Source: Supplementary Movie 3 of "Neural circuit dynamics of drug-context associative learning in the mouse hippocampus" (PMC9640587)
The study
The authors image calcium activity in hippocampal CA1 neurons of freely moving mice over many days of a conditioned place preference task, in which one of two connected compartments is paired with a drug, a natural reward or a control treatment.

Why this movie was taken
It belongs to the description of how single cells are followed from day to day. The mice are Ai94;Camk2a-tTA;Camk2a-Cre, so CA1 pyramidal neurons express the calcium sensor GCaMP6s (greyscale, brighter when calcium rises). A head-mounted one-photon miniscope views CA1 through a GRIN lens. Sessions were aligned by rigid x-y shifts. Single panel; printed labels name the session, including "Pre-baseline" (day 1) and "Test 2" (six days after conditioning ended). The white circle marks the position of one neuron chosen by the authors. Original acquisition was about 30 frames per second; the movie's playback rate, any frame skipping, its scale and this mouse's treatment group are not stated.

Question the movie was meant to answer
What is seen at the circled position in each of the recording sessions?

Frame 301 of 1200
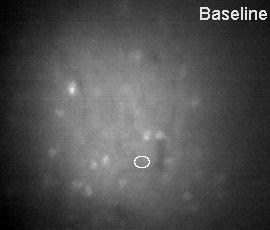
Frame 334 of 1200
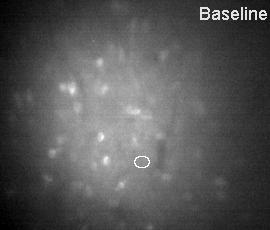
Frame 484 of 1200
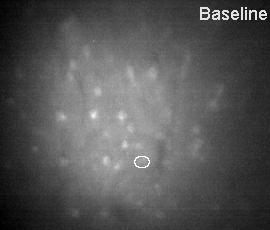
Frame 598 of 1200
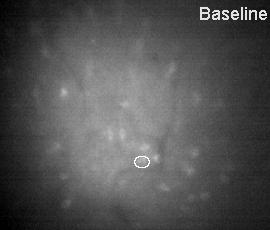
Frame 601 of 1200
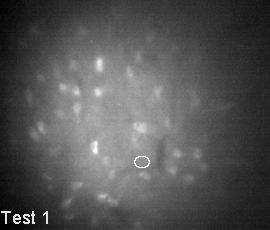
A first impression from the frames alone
An ensemble seen early in Baseline seems to reappear at the opening of Test 1, across conditioning. The notes say the Test 1 opening used mostly different sites from the end of Baseline. Compared instead with Baseline frames 334-343, several sites coincide at 601-616: the soma farthest up, two adjacent somata beside the faint dark line, the dimmer soma below them, and the elongated source at or close to the same place as one visible at 343. Other members differ, including a bright soma just above that source at 343 and a large bright patch near the circle at 601. If confirmed, a group of co-active cells stayed together across the conditioning period while other members changed. Shared location or behaviour could recruit them, but neither is shown. Matches were made by eye.

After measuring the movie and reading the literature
Some hippocampal cells light up together again later
About a quarter to a third of the mouse hippocampal neurons lit at one moment before conditioning were lit again at the start of the first test, more than chance allows, but such partial recurrences link every pair of sessions in the clip and are what cells tuned to places would be expected to give.

When a mouse returns to a familiar place, many of the same CA1 place cells fire again. A movie of the same cells on several days should therefore contain moments that resemble each other. The first reader found one: cells lit early in Baseline seemed to return at the opening of Test 1, after conditioning.

What cannot be tested should come first. The movie carries no position, treatment or full session, so neither place nor conditioning can be shown to be the cause.

The recurrence is real but partial. Of 34 bright peaks in frames 334-343, 9 have a peak within two pixels in frames 601-616, where displaced images give at most 2; for frames 345-357 it is 11 of 33. Source patterns correlate at 0.41 and 0.50, beyond any trace shuffle. Of the five sites the reader named, three hold: the top soma, the left cell of the pair and the dim soma. The right cell of the pair is a different source, 4.5-5 pixels away and with another time course. The elongated source coincides but is barely lit until frames 345-357.

Nothing makes this moment special to conditioning. All six session pairs contain matches at least as good as the one reported, and Baseline with Test 1 has the smallest share of them. Part of the group was co-active in Pre-baseline, before any conditioning, and it did not return as a unit in Test 2. Outside the matching moments the shared cells co-varied no more than random cells in three of four stretches, one of them with only three active cells; the fourth, late Test 1, was higher (p 0.027, uncorrected). In Movie 1 three of them peak at different times.

Place coding with turnover is the best explanation, by inference. One long stretch of Test 2 runs through Pre-baseline patterns in order, as a retraced route would, but this is clear in only one of six session pairs and its length lies within the shuffle maximum. The match in question is a dwell, so a shared state such as rest or the start of a run is not excluded.

The paper already reports the elements: stable place maps from baseline to test 1, cells that lose or gain fields, and co-active clusters tied to particular places. Earlier imaging over weeks (PMC4749549) shows partial overlap of active cells with stable fields. All that remains is one example in one mouse. A bound assembly preserved beyond shared tuning would need position data and full sessions.

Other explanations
1. A bound assembly kept together through conditioning beyond shared place (about 3%). For: late-Test 1 co-variation p 0.027, uncorrected. Against: no excess in Pre-baseline, late Baseline or Test 2; best Test 2 match r 0.146; cells peak apart in Movie 1.
2. Shared non-spatial state such as start of a run, rest, arousal or head direction (about 12%). Not testable without behaviour; the Test 1 match is a dwell, which fits this as well as place.
3. Chance selection of a good pair of moments (about 5%). Nulls for cell overlap are exceeded, but windows were chosen after looking and a best match among few independent states is expected. 
4. Alignment, static or neuropil artefact (about 5%). True for the right member of the pair; rejected for the three confirmed somata by patch r 0.95-0.98 or sub-pixel centroids, zero session shift, and traces dark outside transients. Neuropil may inflate r.

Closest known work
PMC9640587 (source; opened): stable CA1 place maps, place-specific co-active clusters, and turnover across conditioning. Differs: no moment-to-moment pattern matching.
PMC4749549 (opened at passages): CA1 imaging over weeks; stable field locations, partial and declining overlap of active cells, population vectors that still distinguish environments. Nearest independent precedent. Differs: linear tracks, no drug.
PMC9065029 (opened at passages): 32 days of CA1 imaging; population similarity preserves context despite drift. Differs: geometric morph arenas.
Not opened: PMC9209472, PMC12229897. Left as new: only that this one clip shows such a recurrence by eye.

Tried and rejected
My first draft leaned on the ordered Pre-baseline/Test 2 match (window 941-1125 chosen after looking; rho 0.996). Run without choosing a window over all six pairs it is the longest run and spans 28 source frames, but the other five runs span only 2-8, and its length is above the shuffle 95th percentile yet below its maximum; demoted. In the same test runs exceed the shuffle 95th percentile in 3 of 6 pairs (Pre-baseline/Test 2, Baseline/Test 1, Baseline/Test 2). Its 17-of-46 count is replaced by 9 of 34 footprint-level matches. Trace-shift shuffles are generous because they destroy population structure; hence the comparison with real frame pairs. Maxima above 0.9 in a check were smoothing across clip cuts and are discarded (redone). Earlier source lists missed the top soma (redone). Reversed order within the match was too short to claim. Only every second frame was available; labels and circle masked.

